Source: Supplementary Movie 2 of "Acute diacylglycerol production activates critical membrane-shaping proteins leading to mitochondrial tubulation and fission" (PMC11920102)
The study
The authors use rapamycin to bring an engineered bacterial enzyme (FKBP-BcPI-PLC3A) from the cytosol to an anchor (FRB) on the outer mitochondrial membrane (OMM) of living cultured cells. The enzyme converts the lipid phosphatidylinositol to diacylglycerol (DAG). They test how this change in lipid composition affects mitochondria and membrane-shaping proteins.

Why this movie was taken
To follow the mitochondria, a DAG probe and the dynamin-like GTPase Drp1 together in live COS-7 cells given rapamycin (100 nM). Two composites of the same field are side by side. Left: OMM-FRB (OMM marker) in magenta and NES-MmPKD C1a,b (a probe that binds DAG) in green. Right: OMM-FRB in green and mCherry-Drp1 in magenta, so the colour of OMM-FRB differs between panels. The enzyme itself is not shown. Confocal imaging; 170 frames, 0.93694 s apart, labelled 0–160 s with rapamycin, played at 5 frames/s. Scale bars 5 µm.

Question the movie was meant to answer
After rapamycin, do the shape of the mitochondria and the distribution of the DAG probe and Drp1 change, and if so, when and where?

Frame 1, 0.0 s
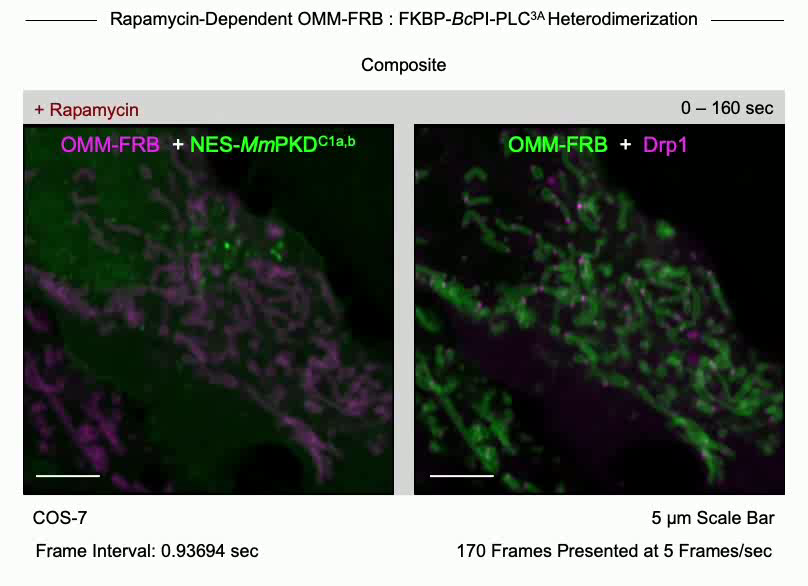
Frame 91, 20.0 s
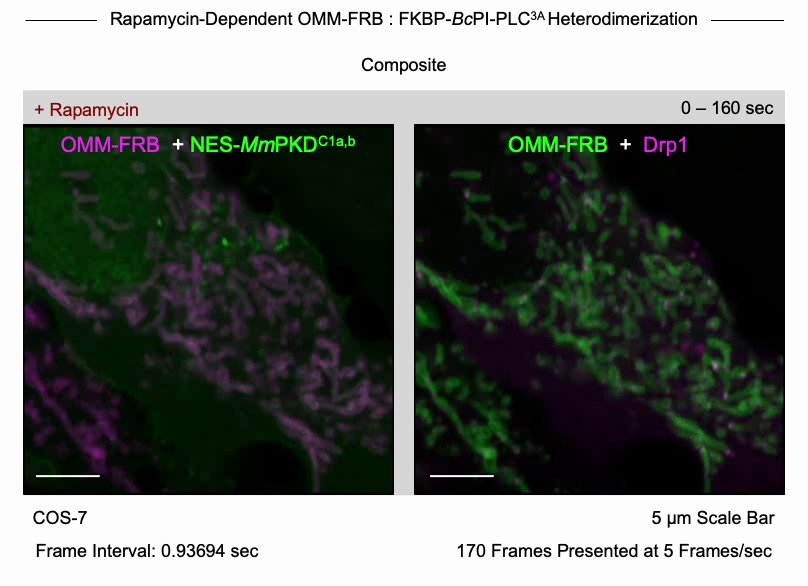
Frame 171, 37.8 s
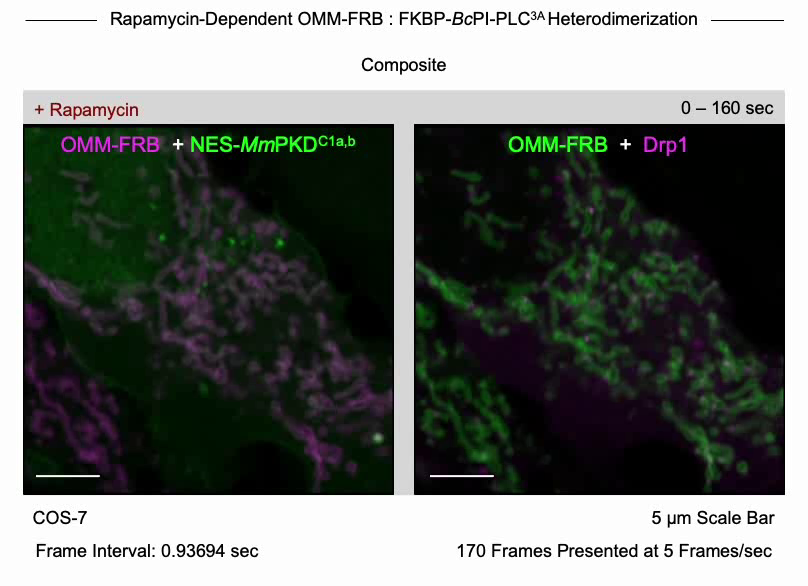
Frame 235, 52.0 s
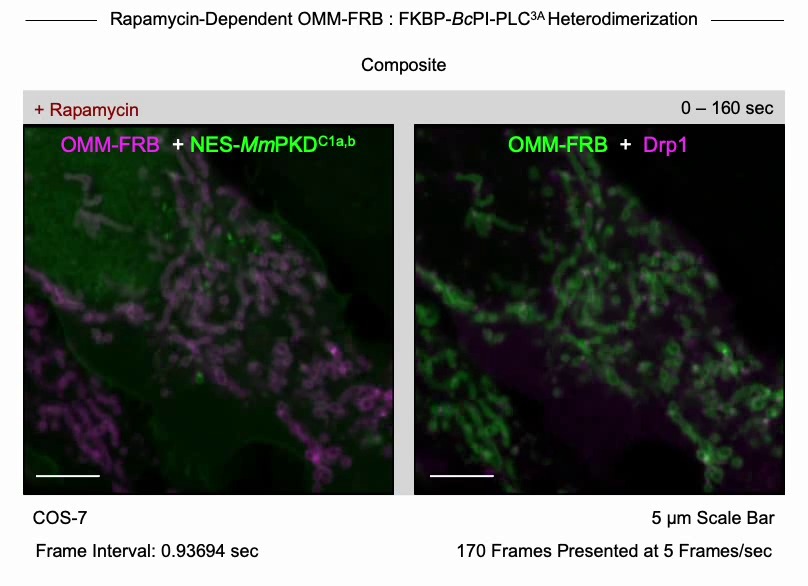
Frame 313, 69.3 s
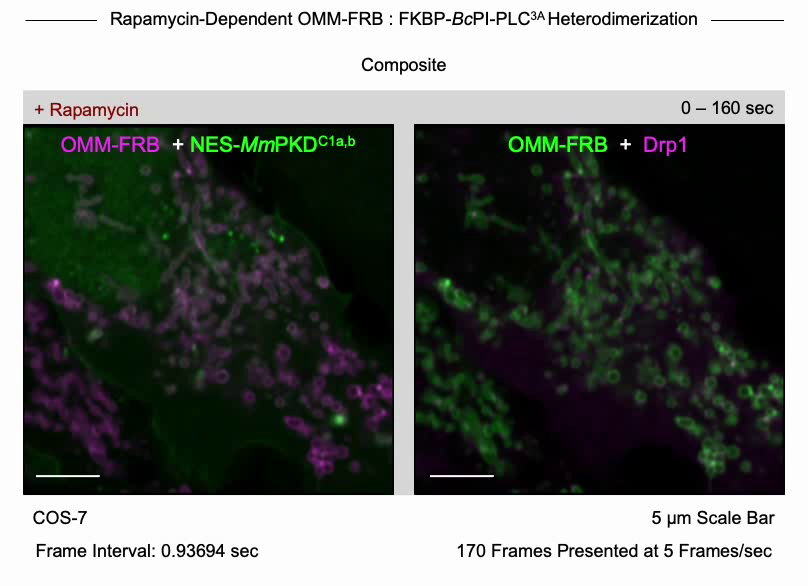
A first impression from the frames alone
Drp1 assemblies are lost tens of seconds before the mitochondria fragment. Seen: bright Drp1 foci fall strongly between about 10 and 20 s while tubules remain intact; widespread rounding comes at about 52-69 s without Drp1 gathering on fragments. Established: Drp1 assemblies normally drive constriction, so fragmentation is usually expected with more, not less, assembled Drp1. Inference: PI loss or DAG gain may destabilise assemblies, trigger fast cutting and disassembly, or make membranes divide with small, brief Drp1 assemblies below detection.

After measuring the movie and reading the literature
Fission-protein spots fade as mitochondria break up
In one cell, bright spots of the division protein Drp1 fade within about half a minute of rapamycin, before its mitochondria round up, but the loss is already in the paper and the missing controls leave its cause, and its lead over the actual cuts, untested.

What cannot be tested comes first: the paper's material that I found has no Drp1 recording without active enzyme, no baseline before rapamycin and no 3D data for this cell, so the cause of the fading is open.

Drp1 assembles into collars that cut mitochondria. The first reader saw its bright spots fade at 10-20 s while mitochondria rounded at 52-69 s. In this one cell the fading is real: with OMM bleed-through removed, spots fall from 88 at 2 s to 50 at 20 s and 45-47 at 40-60 s. Of 46 tracked spots, 11 are lost within 15 s and 19 more by 32 s. Mean Drp1 signal stays flat. Rounding rises only after about 55 s. So spots fade before pieces round up.

That is not the same as loss before cutting. Object length already falls, noisily, by 25-35 s. At the one junction I followed, a spot grew from 7 to 20 s, faded by 28 s, and the tubule parted at about 31-33 s; Fig. 3b shows the same event. At the lower right, where enzyme is strongest, spots hold to about 18 s. In one printed HEK293A cell, spots persist while mitochondria fragment.

I then asked whether lost spots in general mark cuts. Against random mitochondrial sites they seemed to (39% against 15% OMM dips), but against surviving spots the excess vanished, and spots lost within 15 s showed none at any lag. Movement blurs this test. The authors' view that spots disassemble with the cut is thus seen at one site, and not shown for the population. Some early spots may fade without cutting.

Lipid change as the direct cause is untested. Spot lifetime does not follow local enzyme (rho 0.16-0.19, p above 0.2, n=46). My earlier statement that the regional order is reversed was an alignment error and is withdrawn. Ordinary turnover, movement out of the plane after on-stage mixing and local bleaching all remain possible. Compression exaggerates the drop in Movie 1.

The paper reports the central fact: puncta brighten, then decline as fission completes, the Movie 2 title says so, and Supplementary Fig. 3 notes that the brightest are lost by 90 s. Earlier work shows that Drp1 oligomers turn over with or without fission and that GTP hydrolysis drives disassembly. What is left as new is a time course in one uncontrolled cell.

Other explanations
A. PI loss or DAG gain dissolves Drp1 before cutting, about 15%. For: loss falls within enzyme recruitment; early-lost foci show no excess cuts. Against: over foci, lifetime does not follow local enzyme (n=46, rho 0.16, p=0.28) or its rise by 12 s (rho 0.19, p=0.21); the region with most enzyme loses foci last; the paper's reconstitution has DAG recruit more Drp1. A threshold effect is not excluded.
B. Focus or sample movement after mixing rapamycin in on the stage 3-5 s before recording, about 20%. For: OMM correlation with the 3 s frame falls to 0.75-0.88 by 18 s; no baseline. Against: OMM sharpness falls only 3-14% by 18 s and rises in 'left', where foci still fall.
C. Bleaching of immobile foci with a replenished cytosol, about 15%. For: no same-light control; flat mean does not exclude it. Against: right-low foci hold and some brighten to 20 s; later cohorts live longer.
D. Compression or colour bleed alone, under 5%: the printed stills also show loss. It does inflate the speed in Movie 1.

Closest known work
Nearest: PMC11920102 (source, opened), same cell and same loss; it places loss at fission. Left as new: only the count over time and the fading of some foci with no detected cut. PMC4755738 (Ji 2015, passages read): Drp1 oligomers mature and disassemble with or without fission, and residual Drp1 stays on new ends; differs in that little is seen to stay here. PMC7479153 (Montecinos-Franjola 2020, passages read): GTP hydrolysis drives oligomer disassembly and GFP tags slow it; relevant because tag and cell type differ between the COS-7 and HEK293A series. Other papers seen only as search results.

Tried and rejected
WITHDRAWN: 'regional order of foci loss is the reverse of enzyme arrival'. In a check the enzyme panel was misaligned by 15 pixels; registered (correlation 0.99) enzyme half-times are top 19.6, neighbour 24.9, right-low 26.7, left 26.7, centre 32.0 s. Only 'no relation to local enzyme' remains. Also rejected: the 39% against 15% OMM dip as proof of cutting, removed by surviving-foci controls; raw blue-channel counts, which rise after 80 s on OMM rims; dim late Drp1-colour rims as real Drp1, since slope 0.41 in the cell is near 0.35 in the neighbour; Movie 1 as clean readout (compression); neighbour as no-enzyme control (it recruits enzyme). Movies 3, 6, 7, 13 not opened; by description none is a wild-type Drp1 control without active enzyme.

